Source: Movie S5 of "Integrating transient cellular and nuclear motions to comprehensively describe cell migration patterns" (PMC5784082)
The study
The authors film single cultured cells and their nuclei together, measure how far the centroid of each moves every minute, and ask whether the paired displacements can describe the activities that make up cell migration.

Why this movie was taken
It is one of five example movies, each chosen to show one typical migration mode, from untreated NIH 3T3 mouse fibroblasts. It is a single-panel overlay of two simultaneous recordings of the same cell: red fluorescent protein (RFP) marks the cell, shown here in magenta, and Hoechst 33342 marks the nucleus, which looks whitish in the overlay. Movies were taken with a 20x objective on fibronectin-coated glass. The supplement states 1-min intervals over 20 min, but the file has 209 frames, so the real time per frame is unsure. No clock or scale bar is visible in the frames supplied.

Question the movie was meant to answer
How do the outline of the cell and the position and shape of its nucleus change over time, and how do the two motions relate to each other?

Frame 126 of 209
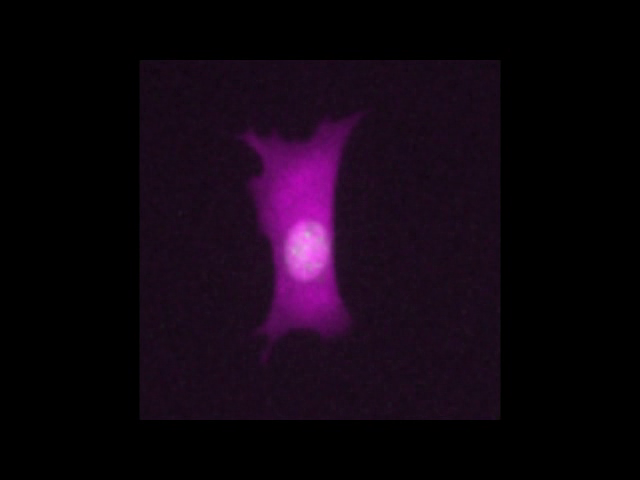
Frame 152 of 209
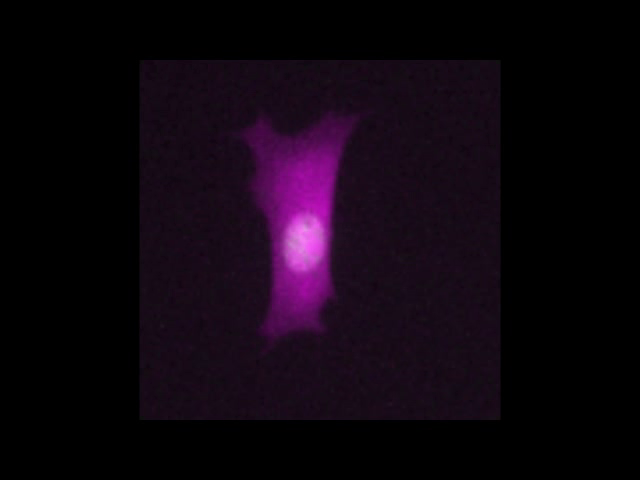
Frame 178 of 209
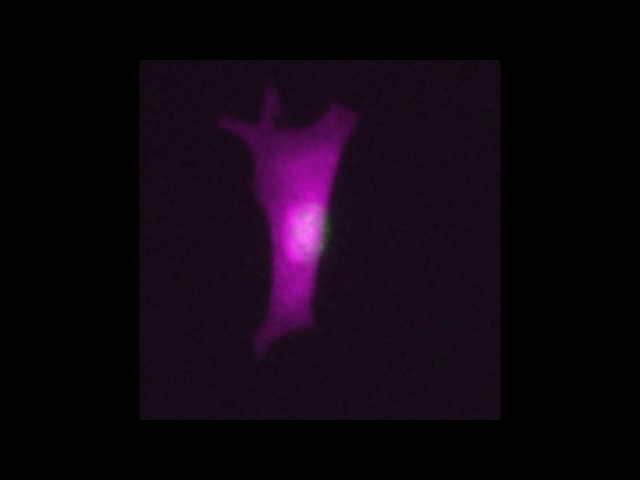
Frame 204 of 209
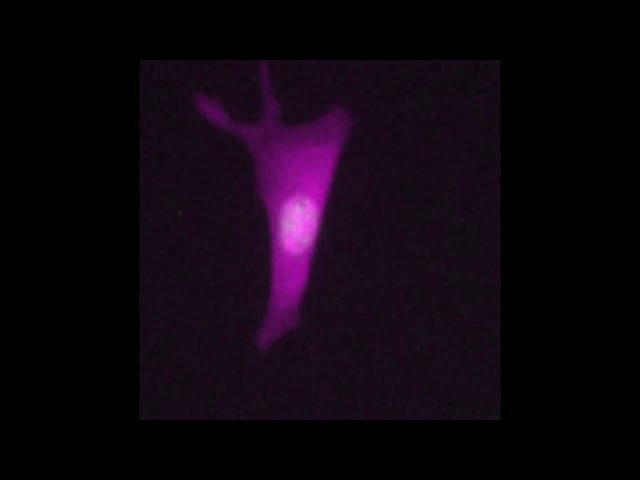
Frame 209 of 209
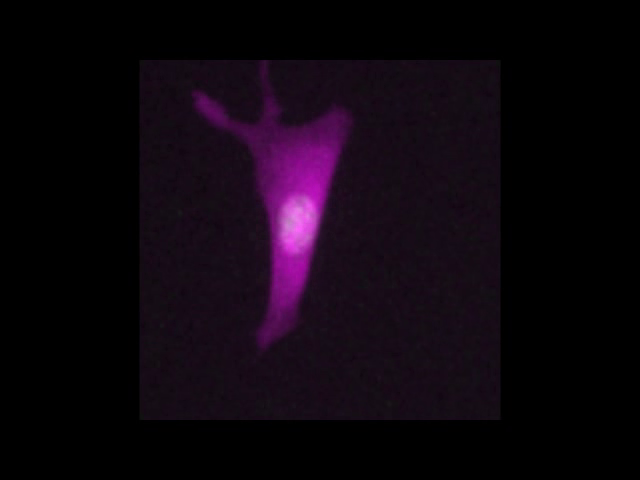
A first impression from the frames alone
The nucleus starts to advance as one rear corner gives way, after a long stall between two probing ends. Seen: from about frame 90 to 126 both ends probe and the nucleus hardly travels. The smooth-flank rear corner draws in over frames 137-152, leaving a spike and notch, and the nucleus starts moving toward the lamella end over the same frames. The forward arm lengthens most later, after frame 167, so the largest protrusion does not precede the first nuclear movement. Inference: loss of rear anchorage, rather than front extension, may set when the nucleus moves. The front prong also broadens over these frames, so the order is suggestive only.

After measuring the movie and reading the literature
Nucleus advances as a rear corner lets go
In one turning fibroblast (1 event in 1 cell) the nucleus sits still and then starts moving towards the new front within a few minutes of one rear corner pulling in; the authors had already drawn and described this, and the movie cannot show whether one causes the other.

This is one event in one cell, and the tests that would show cause (cutting a rear adhesion, blocking myosin locally) cannot be run on it.

A fibroblast that has lost its old front settles upright with two probing ends. Its nucleus is still in frames 101-115 (0.03 px/min), creeps after 115, and moves at 1.2-1.6 px/min in frames 137-178, ending 26 px higher. Over the same time the lower right corner empties, from 1834 px at frame 115 to 733 at 152 and 159 at 178, leaving the spike and notch the first reader saw. The lower left corner stays attached, which also excludes drift. The observation is real.

The order is the weak part. The corner's onset fits at frame 125.5-136.5 across all methods and the nucleus's at 131.5-138.5. The corner is level with or up to about 4 min ahead in most fits, yet both first leave baseline at frame 120. Frames are blended from source images about 3.5 frames apart. Other edges can also give a break near this time. Correlations favour a rear lead (r 0.73) only slightly over a simultaneous front gain (r 0.68), and the rear box empties, which pulls its peak early. The front nearly doubled in area between frames 60 and 137, before the nucleus sped up; its later acceleration comes after nuclear onset, but a focus change at 137-145 makes that unsafe.

Of four other movies, none has a stall followed by one-corner release. In two (S1, S4) rear and nucleus advance together; in S3 the front extends and the nucleus stays; S2 is mixed.

The paper already covers the event. Fig S1, panel IV, draws the right rear of this same cell retracting while the nucleus moves up, and the text calls minutes 44-60 regular detachment after protrusion. The authors' premise, here and in 2016, is that the nucleus stays in protrusion and moves in detachment. Their detachment movie has the nucleus advancing while the main anchors hold, against release being required.

Best reading, with the mechanism inferred: ordinary contraction and rear detachment after a new front has formed (about 0.7). Rear release as the trigger remains possible (about 0.17). Only an approximate timing in one cell is left as new.

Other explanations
1. Rear release itself sets when the nucleus moves (first reader). FOR: corner onset is level or up to about 4 min earlier in most fits, its loss peaks earlier, r 0.73 with rear leading. AGAINST: onset ranges overlap, both leave baseline at frame 120, the fixed box empties and so pulls its peak early, 0 of 4 replication, and in the paper's own detachment movie the nucleus advances while the main rear anchors hold, so release is not required. UNTESTED: cause. Probability about 0.17.
2. Pulling from the spread front moves the nucleus and drags the rear. FOR: front area nearly doubled beforehand, r 0.68. AGAINST: about 55 frames of front growth (60-115) with no upward nuclear motion; the late front acceleration fits after the nucleus starts, though defocus clouds this. UNTESTED: traction. Probability about 0.10.
3. Focus, channel shift or drift. FOR: softening and an x shift fall in the window. AGAINST: sustained 26 px y movement, also late in the RFP channel, with the rear left tip fixed. Probability about 0.03 for the event; these faults do blur its order.

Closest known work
Nearest: PMC5784082 (source, opened): same cell and event, drawn and described; no lag given.
PMC5037420 (opened at passages): same group, 2016; nucleus still while the leading edge probes, then trailing-edge contraction detaches adhesions and the nucleus moves with the body. Same rule, other cells.
PMC5863766 (opened at passages): front-driven versus rear-driven start of migration in Dictyostelium at 1 s; same question, no nuclear timing in the passages read.
PMC3972233 (abstract only): nuclear and whole-cell motion in glioma cells.
PMC3907232 (memory lead on forward pulling of the fibroblast nucleus) could not be opened.
Left as new: only the approximate timing (onsets within about 0-4 min) in one cell.

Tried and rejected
Breakpoint fits over RFP and nuclear thresholds, windows, box borders and a diagonal corner tracker: ranges overlap; lowest corner values come from the longest window, where the trace has already flattened. Comparison edges: front fits at 141-148 in most cases, but the front left and rear left edges also give breaks at 135.5 and 131 in the short window, so a break near this time is not unique to the rear right corner. Lagged correlation undecided. Early turning phase as a second test: from frame 1 to 60 the right tip moves 55 px left and the nucleus 19 px left, but the left tail also retracts 48 px the other way and there is no stall, so it is not a clean test. RFP-channel nucleus: same late advance, noisier. S1 debris as a fixed point and the S4 front trace were badly tracked and not used. One script stopped with an error and was rerun.

